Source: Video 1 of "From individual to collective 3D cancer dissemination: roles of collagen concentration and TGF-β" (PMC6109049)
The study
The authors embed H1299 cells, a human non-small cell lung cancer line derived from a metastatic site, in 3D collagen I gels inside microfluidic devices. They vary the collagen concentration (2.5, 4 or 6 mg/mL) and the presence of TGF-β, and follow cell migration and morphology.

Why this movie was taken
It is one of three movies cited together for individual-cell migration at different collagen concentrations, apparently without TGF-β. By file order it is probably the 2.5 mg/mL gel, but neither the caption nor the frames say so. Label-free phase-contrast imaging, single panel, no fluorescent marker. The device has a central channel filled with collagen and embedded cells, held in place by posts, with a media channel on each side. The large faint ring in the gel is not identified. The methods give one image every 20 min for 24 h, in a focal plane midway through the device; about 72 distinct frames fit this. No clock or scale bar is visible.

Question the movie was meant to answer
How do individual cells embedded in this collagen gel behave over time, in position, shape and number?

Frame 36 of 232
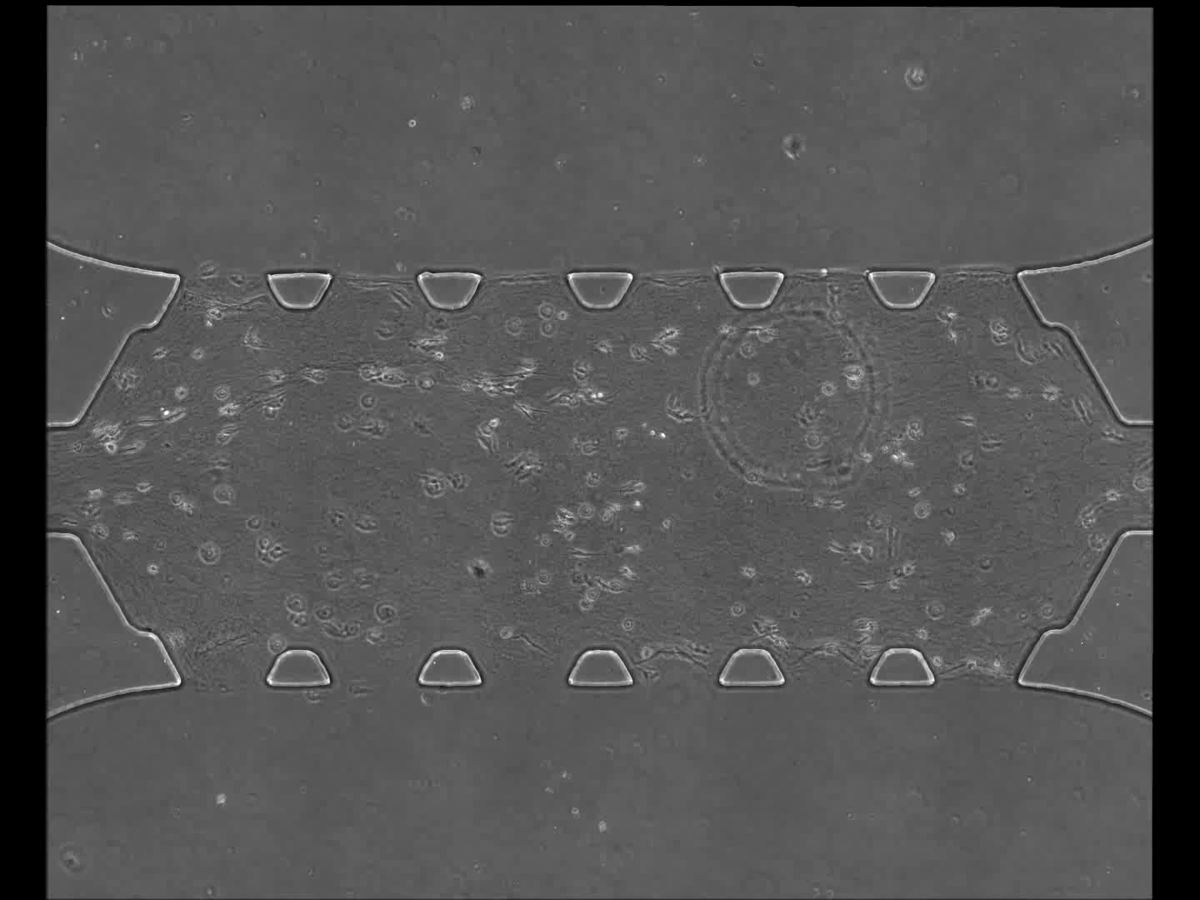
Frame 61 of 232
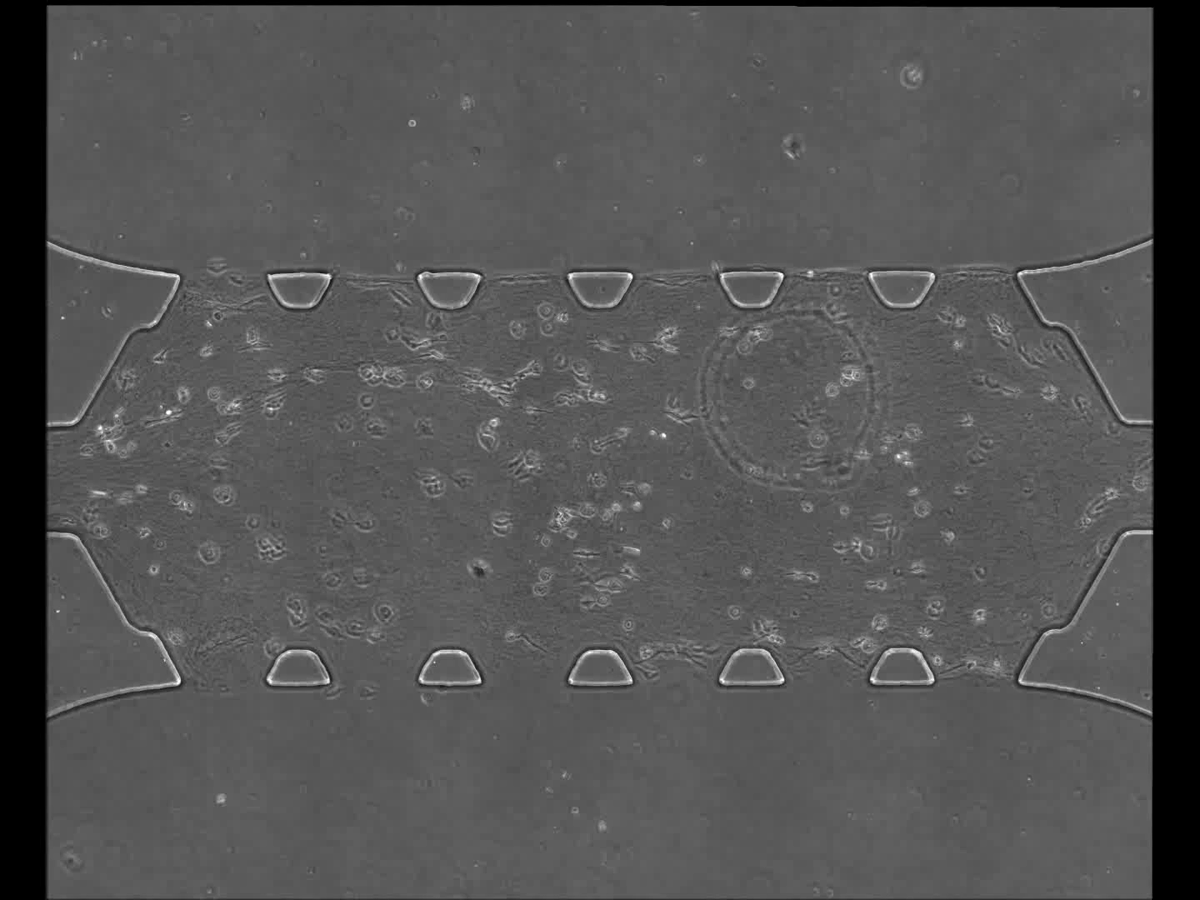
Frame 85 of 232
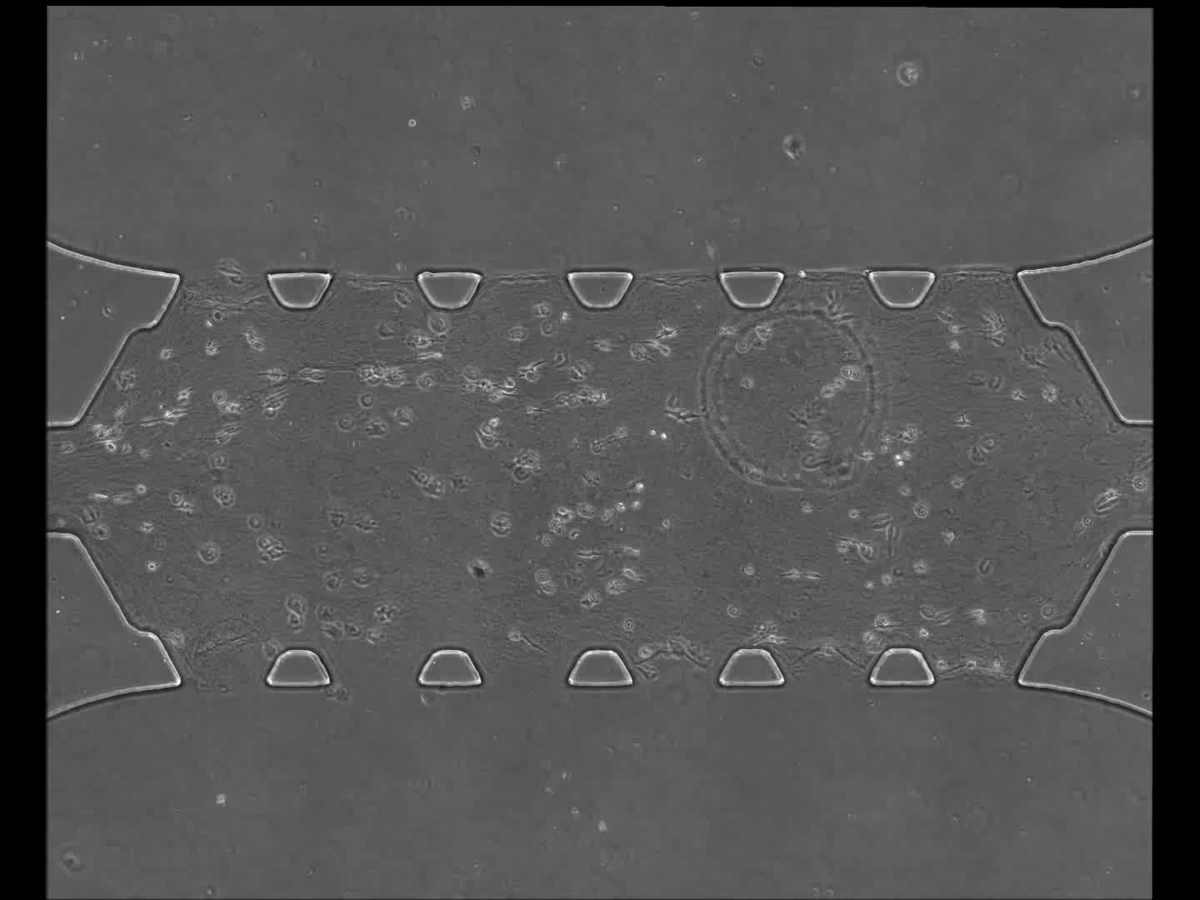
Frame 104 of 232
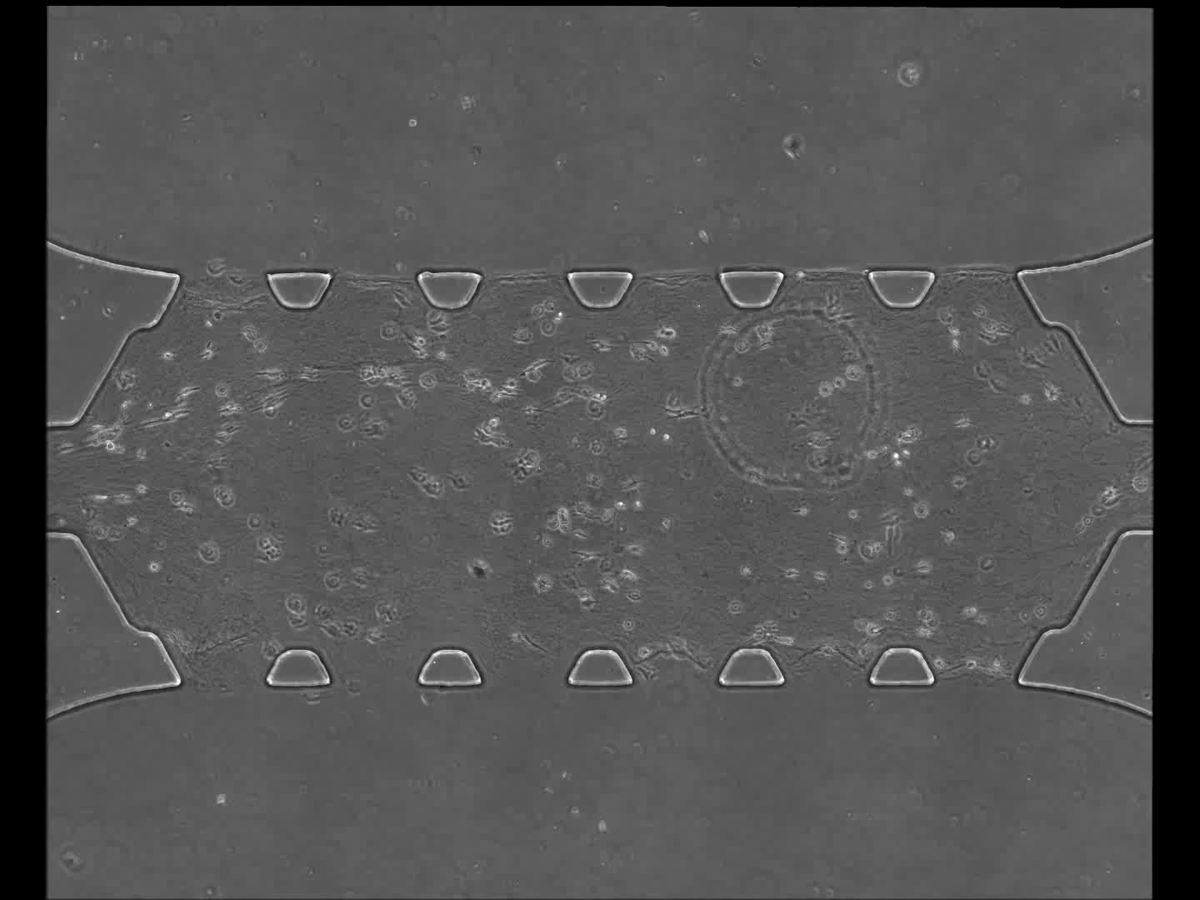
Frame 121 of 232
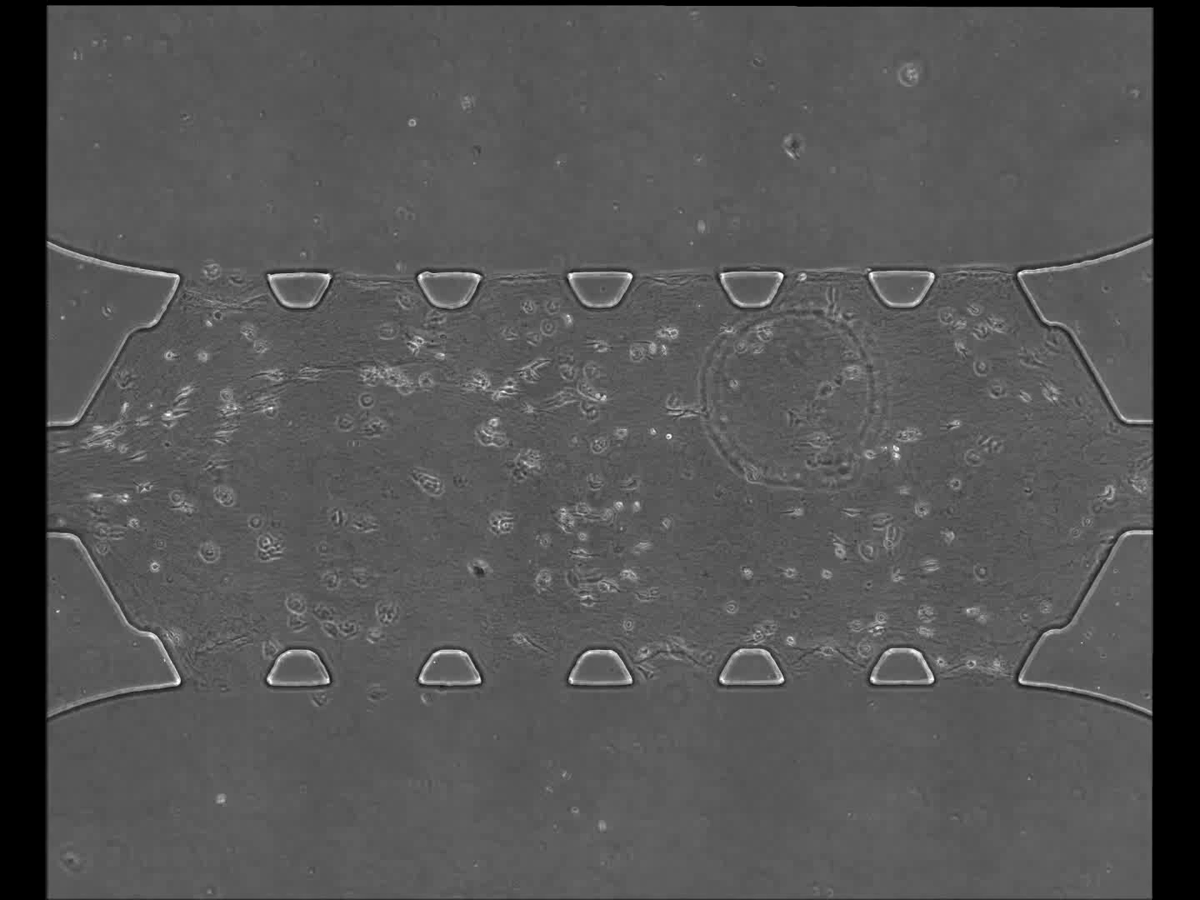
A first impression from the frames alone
Cells round up and then re-form an upright rod at the same site and on the same crosswise axis. Seen: upright, paired bars lie across the channel at this site in the early frames (14-66). They become several rounded, compact outlines around frames 163-176. By frame 183 an upright rod is back at almost the same place with nearly the same axis, and it stays to about frame 222. Most spindles nearby lie along the channel, so this axis is locally unusual. Established: cells can leave retraction fibres when they round, and traction can leave collagen locally aligned. Inference: the site may keep a memory of orientation, in a remodelled fibre track or residual adhesions, which guides the cells when they re-elongate. This would explain why so much shape turnover gives so little travel: cells may reuse tracks they have already made. It might be new for single tumour cells after rounding, but one site cannot show it.

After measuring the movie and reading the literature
Upright rod returns within a changing cell column
At one site in a collagen gel an upright cell shape gave way to a stack of round cells for about four hours and then came back on nearly the same line, but one cell had joined and another had left, so it is not shown that any one cell remembered its direction.

First, what is lacking. This is one event at one site, without a nuclear label, z-stack or collagen image, so neither the identity of the returning cell nor any fibre track can be tested. My cohort test gives an answer that depends on its thresholds, and its strict form misses the focal event.

What is seen: an upright paired bar stands across a channel in which cell edges mostly run lengthwise (5-8 degrees). It lasts from frame 12 to about 142. Over about 12 images, roughly 4 h at the stated 20 min interval, it gives way to three stacked rings, and a rod is back by 180-185. Edge coherence falls from 0.35-0.50 early to 0.07-0.16 and recovers to 0.26-0.53. The midline returns within about 1 px, although that fit favours upright answers; the regional axis shifts from 87-101 degrees early to 66-89 later and goes on tilting. Drift and global focus do not explain the change.

The cast changes too. A bright body moves from a round outline on the left to the bar's foot during frames 103-125. The flat cell above rounds up on top of the bar at 138-142. One body leaves leftward at 172-185, while the rod appears where the middle and lower rings had been. The upright arrangement thus passed into the stacking of the group. I favour packing of a crowded file, with the middle cell probably re-elongating; both are inference.

Do other cells recover their axis? A fixed-site test said yes strongly, but static halos fool it. Following linked cells under a strict rounding rule, 14 of 27 events in this movie recovered within 20 degrees against 11.8 by shuffling (p 0.21). Against my reading, looser rules gave more than chance in all three single-cell movies, 40 of 59 against 27.5 here. Requiring no residual axis in between, the result was null under one rule (14 events) and positive under another (30 events). Shallow dips, shared local alignment and, in Video 3, static cells weaken this. Some axis persistence is plausible; its cause is untested.

The paper measures speed, displacement and cluster shape, not axis recovery. Footprint memory is known for dividing cells and self-made fibre guidance for single cells, with no sign that later cells gain. The event is real, but memory here is neither shown nor excluded.

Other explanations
1. Track or residual-adhesion memory, about 30%. For: midline; with looser rules recovery exceeded shuffling in all 3 movies (main 0.61 vs 0.46, n=59, p 0.0004-0.0008; 40 of 59 within 20 deg vs 27.5 shuffled; and 0.61 vs 0.44, n=55). With the loosest rule it held for axis-free gaps in main (0.58 vs 0.32, n=30, p 0.001) and Video 2 (0.52 vs 0.16, n=18). Against: cells exchanged at the focal site; with the strict rule main gave 14 of 27 within 20 deg vs 11.8 shuffled (p 0.21); with the middle rule axis-free gaps in main gave 0.57 vs 0.55 (n=14, p 0.38); the neighbouring site's axis predicts nearly as well for the loosest rule in main (0.52 vs own 0.61). The shallow dips may be incomplete rounding.
2. Division with daughters on the mother's axis, about 10%. For: roughly four bodies by 180. Against: the leaving body seems to come from the upper cell, and no mitotic figure is resolved.
3. Focus or overlap in z as main cause, about 10%. For: bars look like halos of out-of-focus cells; global sharpness ranges 0.58-1.49. Against: sharpness about 0.92-1.05 during 142-180 and the adjacent round cell keeps its look. A local z shift stays possible.

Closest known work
Nearest opened: PMC7614879: retraction fibres act as physical memory and daughters respread into the mother's footprint. Same idea; differs in being 2D/spheroid MCF10A and mitotic, while division is unproven here.
PMC4872764 (opened): HT1080 in 3D collagen mostly stay elongated in mitosis and long axis predicts division axis; not interphase rounding.
PMC8956187 (opened): single cells remodel fibres into self-reinforcing guidance; persistence did not correlate with time of migration start, which argues against later cells reusing tracks. Measures migration, not axis recovery.
PMC8257581 (search abstract only): migration guided by long-lived spatial memory.
PMC10165398 (search abstract only): interphase rounding forms retraction fibres.
Left as new: only the possible recovery of axis by non-dividing H1299 cells in 3D collagen, which is not established.

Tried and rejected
Fixed-grid test gave strong recovery in all 3 movies (main 0.74 vs 0.46 shuffled, n=111): rejected because a site off the centre of a cell sees a fixed tangential halo edge.
Cell-centred test, main: 0.56 vs 0.46 (n=42, p 0.039), 0.53 vs 0.44 (27, 0.13), 0.50 vs 0.46 (16, 0.32). Video 2: 0.48 vs 0.31 (11, 0.13), 0.35 vs 0.31 (7, 0.42). Video 3: 0.85 vs 0.02 (10, <0.001), but cells scarcely move and the residual axis while 'round' already matched (0.89). Printed upright/flat labels in a check are reversed; a check corrects them.
Positive control failed for the strict test: it does not detect the focal event, because the site breaks into three tracks (images 1-14, 16-44, 46-57). The 0.3 rule also misses it; the 0.25 rule flags only a short segment at images 47-55. So the strict null cannot exclude memory of this kind.
Crosswise cells: strict rule 1 of 1 stayed upright in main, 0 of 2 in Video 2, 4 of 4 in Video 3; too few.
Simulated power at n=27: 0.30, 0.69, 0.94 for memory in a quarter, half, three quarters of events. A montage shows some events are overlaps or out-of-focus patterns.

